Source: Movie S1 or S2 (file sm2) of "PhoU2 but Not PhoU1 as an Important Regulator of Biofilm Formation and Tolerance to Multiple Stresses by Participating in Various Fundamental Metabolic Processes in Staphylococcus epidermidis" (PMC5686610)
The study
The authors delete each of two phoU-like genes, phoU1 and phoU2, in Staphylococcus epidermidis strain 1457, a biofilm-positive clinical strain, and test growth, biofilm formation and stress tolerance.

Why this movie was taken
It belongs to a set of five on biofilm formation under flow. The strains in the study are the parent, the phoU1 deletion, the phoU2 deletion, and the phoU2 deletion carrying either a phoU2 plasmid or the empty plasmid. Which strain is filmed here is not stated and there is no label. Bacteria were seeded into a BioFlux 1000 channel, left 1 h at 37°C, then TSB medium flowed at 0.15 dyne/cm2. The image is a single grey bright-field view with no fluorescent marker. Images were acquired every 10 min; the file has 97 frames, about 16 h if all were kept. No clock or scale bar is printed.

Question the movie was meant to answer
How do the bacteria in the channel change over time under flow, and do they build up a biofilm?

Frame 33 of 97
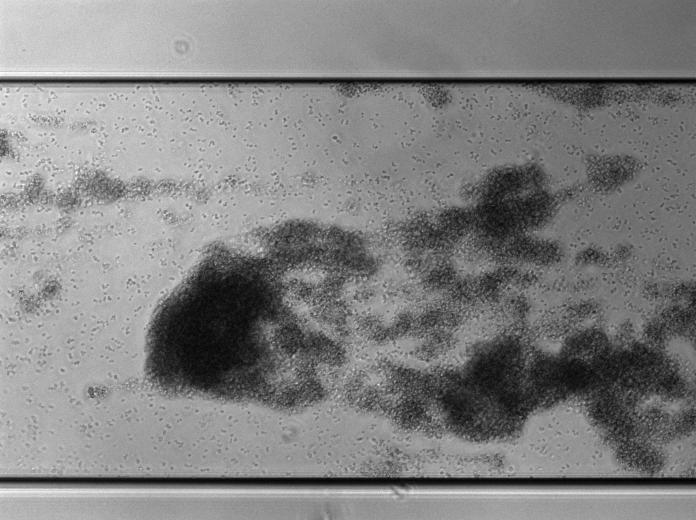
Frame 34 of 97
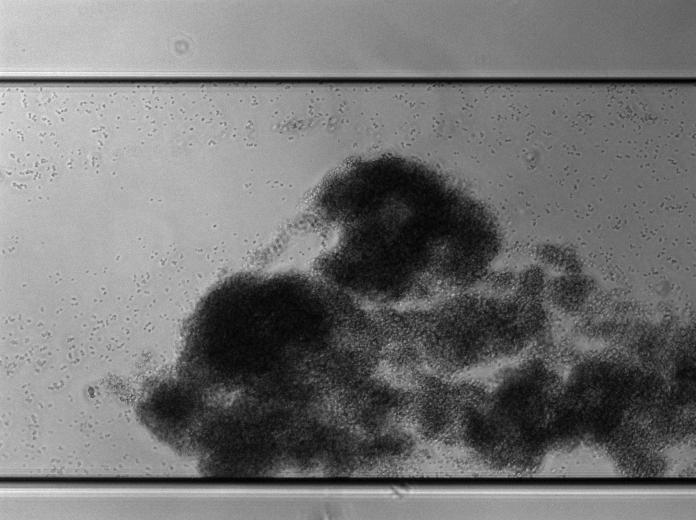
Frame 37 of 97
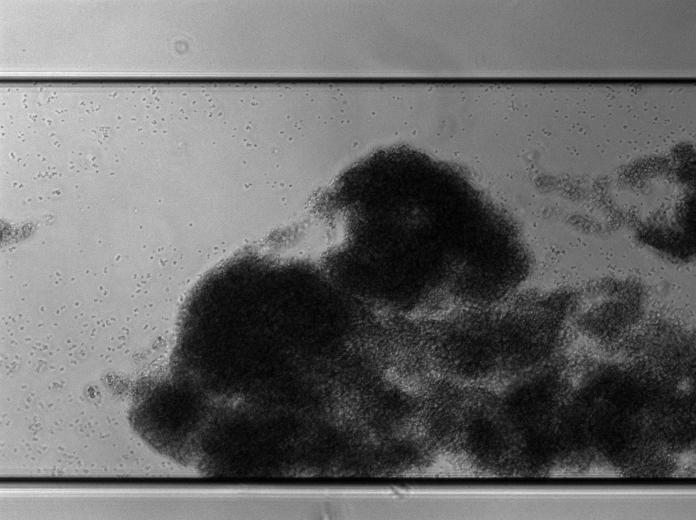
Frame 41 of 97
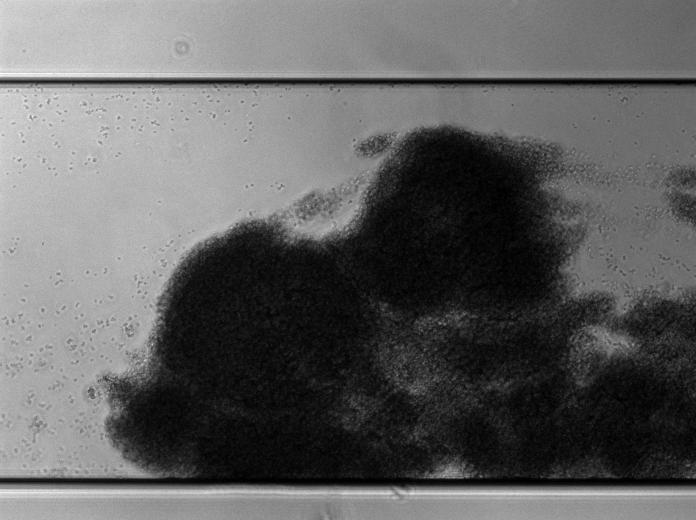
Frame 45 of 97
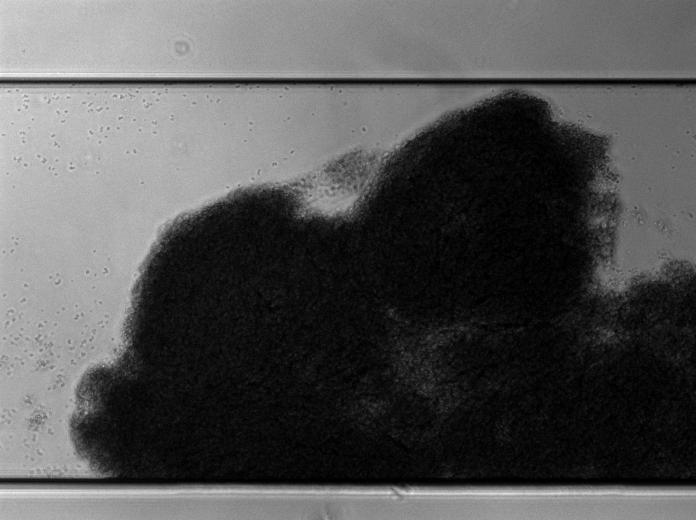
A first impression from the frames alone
Floor cells stop building microcolonies while the anchored biofilm next to them expands. Seen: from frames 1 to 25 cells on this floor enlarge in place and become stacked microcolonies within about 4 h. From about frame 34 to 53, roughly 3 h, the single cells and pairs left on the same floor do not thicken into colonies and become fewer, while the biofilm a few cell lengths away advances against the flow. Inference: the change from keeping to not keeping daughters happens at about 5.5 h, well before the sloughing, so the later loss of retention need not be caused by the plug sliding over the floor. Candidate causes are secreted surfactant peptides or other products from growing upstream biomass, depletion of medium by upstream biofilm, raised shear as the channel narrows, or selection of a slow-growing remnant. The upstream biofilm is fed by the same medium, which makes simple starvation less likely.

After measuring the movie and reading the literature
Cells left after first detachment rebuild no colonies
After young colonies were torn off the floor of a flow channel, the bacteria left near one wall stopped piling up and thinned out over about three hours while a clump lodged beside them kept expanding; a second movie shows the same lack of piling up for one hour, and a sheltered patch of floor was a partial exception.

What cannot be tested comes first: the cause. These are unlabelled bright-field frames 10 min apart, and a spot-based score of division was at chance even early. Whether cells divide and lose daughters, or divide slowly, stays open.

Early on, cells stay where they land and pile up. By the far wall, objects that persist 40 min enlarge 1.36-fold in frames 2-9. Between frames 31 and 34 most microcolonies lift, string together and lodge as one mass; cover there falls from 43% to 6%. The first reader placed the change well before sloughing. That holds only for the final slough at frames 55-61; this earlier detachment comes immediately before.

Afterwards the far-wall objects do not enlarge (0.90-fold per 40 min; two of eight start times are at 1.02 and 1.04), numbers go from 66 to 27, and 30% of the frame-34 cohort survive 13 frames, against 80% from frame 3 and 64% from frame 10. Most are residents from frame to frame, not traffic: 73% persist above chance at frames 34-38 and 52% at 47-53, against 9% after the last slough. The lodged mass meanwhile spreads from 38% to 83% of the field, part of which may be capture. Focus and drift do not explain this.

It is not uniform. Ahead of the upstream lobe, about 23 cells stay about 23, and growth is 1.33-fold from frames 34-35, 1.09 pooled over 34-38, 1.21 over 38-42, then 0.80. Two small clumps form late by the wall.

Shear is a plausible contributor: loss looks worst beside the narrowing, though on about 6 cells a frame. Against it, near and far halves of the wall region lose cells alike, and the wall stalls while the gap is open. A wholly dissolved signal fits poorly with the lobe exception, but was not tested.

Movie 1 repeats the failure to thicken for 7 frames (0.88 against 1.34 early). There, however, few cells trace back across the sweep (0.23 to the frame before), so 'left-behind residents' is secure only in the main movie. Movies 3-5 do not offer the test.

The paper gives maximum size and time, and Fig. 6 has unremarked dips. S. aureus exodus with hours of falling floor density beside towers is published. What is left is the species, colonies lost first, and a tracked remnant that mostly does not rebuild: a new case of a known kind.

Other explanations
Shear alone (about 20%). For: persistence beside the narrowing 0.29 at f47-53 (only about 6 cells a frame) and 0.89 at first ahead of the lobe; projected open width 25% at f34, 2% at f44. Against: far and near halves of the far-wall region do not differ (0.71/0.69/0.65/0.50 v 0.72/0.67/0.68/0.55), the near-lobe zone falls to the same 0.53, and the wall stalls while the gap is still 51-66 px. Local shear was not measured.
Selection of weakly clumping cells (about 15%): fits the main movie's old residents; Movie 1's poor traceback is against it.
Secreted surfactant, nuclease or other upstream product (about 8%): not tested; the near-lobe zone growing at first, and dense floor cells in Movie 4, are weak evidence against.
Growth slowdown or medium depletion (about 5%): division could not be scored; the expanding lodged mass argues against it, but part of that expansion may be capture.
Focus, masking or traffic artefact (about 2%): ring contrast, persistence and the early-frame positive control are against it.

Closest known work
Nearest: PMC6637047 (opened). S. aureus in microchannels: multiplication, exodus from the floor at about 7 h, floor density falling for several more hours at 0.6 dyne/cm2, towers arising from a 'basal layer of seemingly quiescent cells' and sometimes blocking the channel. That is the same course. Left as new: S. epidermidis, stacked microcolonies lost first, and per-object persistence and growth of the remnant.
PMC6960292 (opened): S. aureus BioFlux; exodus leaves dispersed cells, Sae dependent and Agr independent; the remaining cells keep replicating and form microcolonies. Here, over 2-3 h, they mostly do not.
PMC12844980 (opened): S. aureus growth, exodus and regrowth; intermediate shear suppresses regrowth.
PMC4244807, PMC3458918, PMC9358717: search hits only, not opened.

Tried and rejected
New spots beside old ones as daughters: at chance in early frames too (48 v 43.0 expected, far wall f3-10), so not a division score. Small-object growth as continued division: time reversal gives as much. Distance to the plug as the driver: no near/far difference at the wall. Group membership as a predictor of loss: inconsistent in sign. Focus and drift: not supported. A first detector run gave no output. From f45 the projected gap reads about zero, so gap against loss cannot be followed further.

